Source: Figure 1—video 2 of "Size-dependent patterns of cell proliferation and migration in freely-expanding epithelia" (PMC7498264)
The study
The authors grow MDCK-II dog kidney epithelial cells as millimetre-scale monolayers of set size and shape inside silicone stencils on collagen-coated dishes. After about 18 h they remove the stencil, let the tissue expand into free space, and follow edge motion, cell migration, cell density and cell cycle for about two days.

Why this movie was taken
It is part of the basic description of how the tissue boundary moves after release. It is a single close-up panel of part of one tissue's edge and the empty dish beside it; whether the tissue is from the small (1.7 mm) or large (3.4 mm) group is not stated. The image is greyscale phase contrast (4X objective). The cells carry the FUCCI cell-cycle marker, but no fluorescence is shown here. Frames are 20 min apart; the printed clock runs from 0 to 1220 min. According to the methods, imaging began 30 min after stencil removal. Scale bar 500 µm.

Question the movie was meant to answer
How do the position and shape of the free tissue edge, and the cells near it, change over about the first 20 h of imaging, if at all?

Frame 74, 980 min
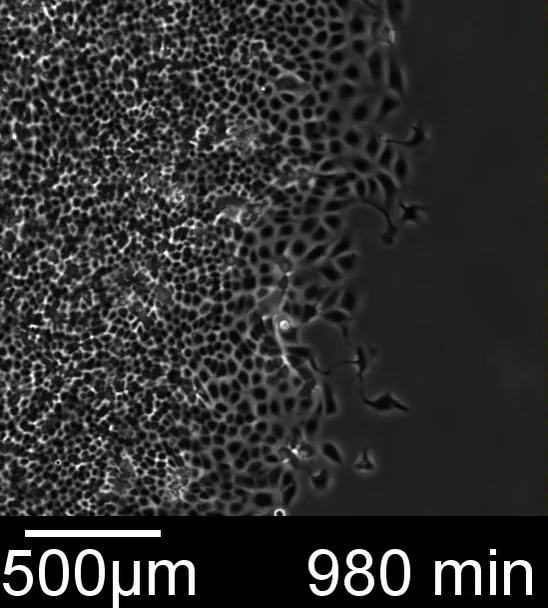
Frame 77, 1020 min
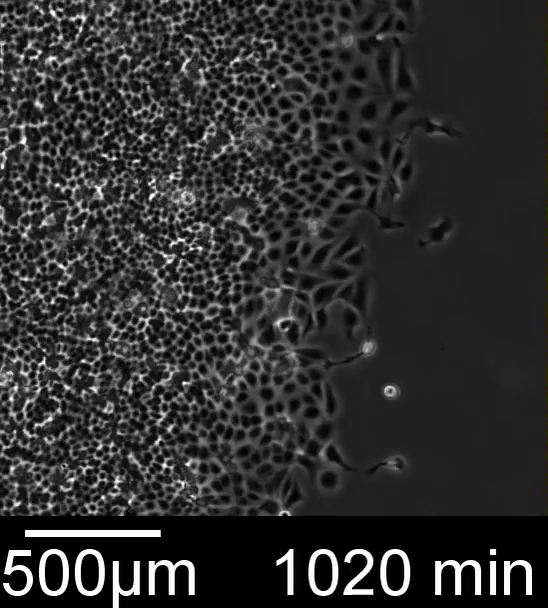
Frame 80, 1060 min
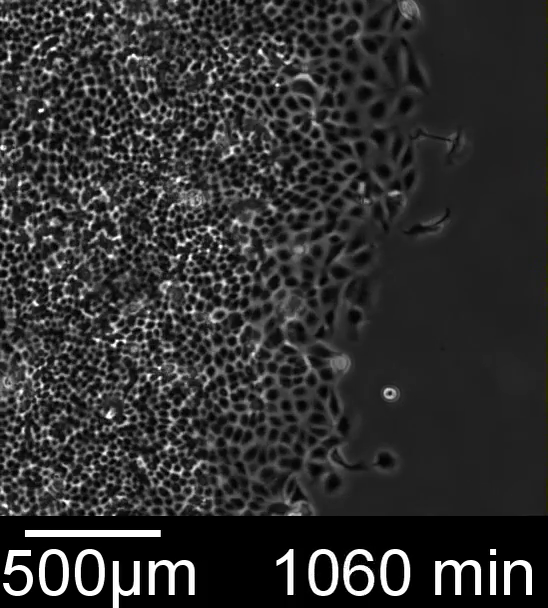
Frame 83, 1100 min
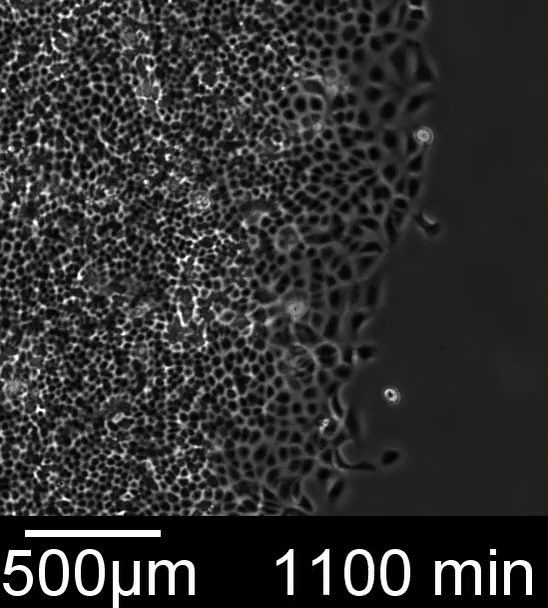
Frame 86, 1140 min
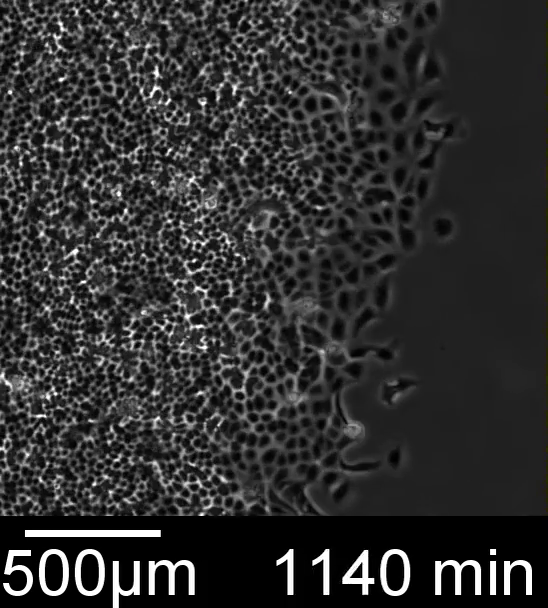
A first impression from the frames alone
Matched pair: the tethered rounded cell snaps back, while the untethered one stays fixed. At 1020 min two bright spheres lie close together outside the same margin. The one with thin links is about 60-70 µm back against the sheet by 1040 min. The one without a visible link stays within a few µm through 1100 min, then spreads. Rounding alone therefore did not displace a cell or make it drift. Inference: the link supplies the retracting force, and an untethered rounded cell keeps enough residual attachment, perhaps retraction fibres, to hold its place. This internal comparison strengthens the tension reading beyond the two snap-backs alone. It is one pair.

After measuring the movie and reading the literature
Rounded edge cells: one reeled in, one stays
At the front of a spreading kidney-cell sheet, a cell that balled up while still strung to the sheet was drawn back along that string, and a nearby balled-up cell stayed put, but the second cell had also been on a string 20 minutes earlier, so it is not a clean untethered control.

What cannot be shown comes first. No test of force is possible with these files, no other movie resolves single links, and the supposed control fails: the 'untethered' cell was already round and visibly linked at 1000 min. The two cells formed a chain: sheet, upper cell, lower cell. The comparison is between a link anchored in the sheet that persisted and a link to another loose cell that was lost.

The positions themselves are right. At 1020 min the upper sphere hangs on a thin strand; at 1040 min a sphere sits at the strand's base and the strand is gone. The step is 37.5 px, within about one degree of the strand. The lower sphere moves at most about 3 px per step until 1100 min, then spreads and seems to become two cells. A stationary speck excludes drift. The printed scale bar appears twice too large, since edge speed and density disagree with Fig 1; the step is about 69 µm corrected, 139 µm by the bar.

I counted the other cases in this movie. Of four outlying cells with a clear link before or while rounding, two returned to the margin and two stayed out after the link vanished; a fifth, uncertain cell also stayed out. Of three unlinked round cells, two are steady and one steps 7-13 px. A spread linked cell shifts back about 11 px without rounding. In favour of a special event, in a survey of tip steps after frame 58 the clear inward jumps of 25 px or more are the two rounding cells; the other flagged steps are debris, sideways moves, or one ambiguous spread cell. Two cells that round on the margin hardly move and are followed by two cells, so rounding alone does not cause large movement.

The best reading is ordinary cell biology. Cells entering division loosen from the dish but keep neighbour adhesion (MDCK included) and retraction fibres that hold position. A surviving anchored link would then bring the cell home. Pull by the sheet and withdrawal of the cell's own tail look the same here. Link persistence is partly the outcome, so the pair adds little to the tension argument beyond the alignment of motion and strand.

The paper's text passages and the figures I opened (1, 2, 5, three supplements) do not show these events; they do show that front cells cycle rapidly. I rate this a small new case of a known kind, from one edge of one tissue.

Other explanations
1. The link is the cell's own trailing process, and the body withdraws to its last foothold; no pull from the sheet (about 20%). For: thin dark strand continuous with the cell. Against: nothing decisive; membranes are unlabelled.
2. The cell crawled back while spread between frames (about 10%). For: 20 min sampling; a spread front cell moves about 24 px between two times (eye estimate); a spread linked cell shifts back about 11 px from 1080 to 1100 min without rounding, then out again. Against: the pair cell is a sphere in both frames; no clear spread-cell retraction of 25 px or more was found in the band survey, which can miss cells hidden behind others.
3. Identity swap: the base cell rounds and the tip cell leaves (about 5%). For: no intermediate frame. Against: no tip cell or floating sphere remains in the open area at 1040 min.
4. Drift, splice or duplicates: excluded.
5. Chance placement of weakly held cells (about 5%): the fifth cell's 7-13 px jitter shows that unlinked round cells can move, but far less than 37 px and not toward the margin consistently.

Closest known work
Nearest: PMC10104879 (opened, passages): mitotic cells weaken matrix adhesion and strengthen adhesion to neighbours, MDCK included, proposed to prevent delamination. Same: substrate grip lost, neighbour attachment kept. Differs: force spectroscopy, no outlying front cell drawn back. Left as new: two sightings of a rounded front cell returning along a thin link, plus failures.
PMC7614879 (opened, passages): rounding cells stay anchored by retraction fibres that guide respreading. Same: holds position, respreads. Differs: MCF10A, no free-edge tether.
PMC10165398 (opened, passages): mitotic retraction-fibre tips stay in place, enzyme-detached ones slip. Differs: HeLa, no sheet.
PMC8918985 (abstract only): bridges between leaders and followers in keratocyte sheets; no rounding.
PMC6110746 (abstract only): MDCK followers pull on future leaders; no mitosis or thin link.
No paper with this exact event was found in my searches (9).

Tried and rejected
Drift registration on empty field gave spurious shifts after frame 77; replaced by the fixed speck. Automatic bright-blob scoring was noisy, so events were chosen by eye, unblinded. Automatic dark-body centroids failed for the second snap-back and the upper cell at 1160 min; eye positions used for the former, no displacement claimed for the latter. The band survey of tips also flags debris and sideways moves, so it was checked by eye. The 'matched pair' design is rejected because both cells were links of one chain.

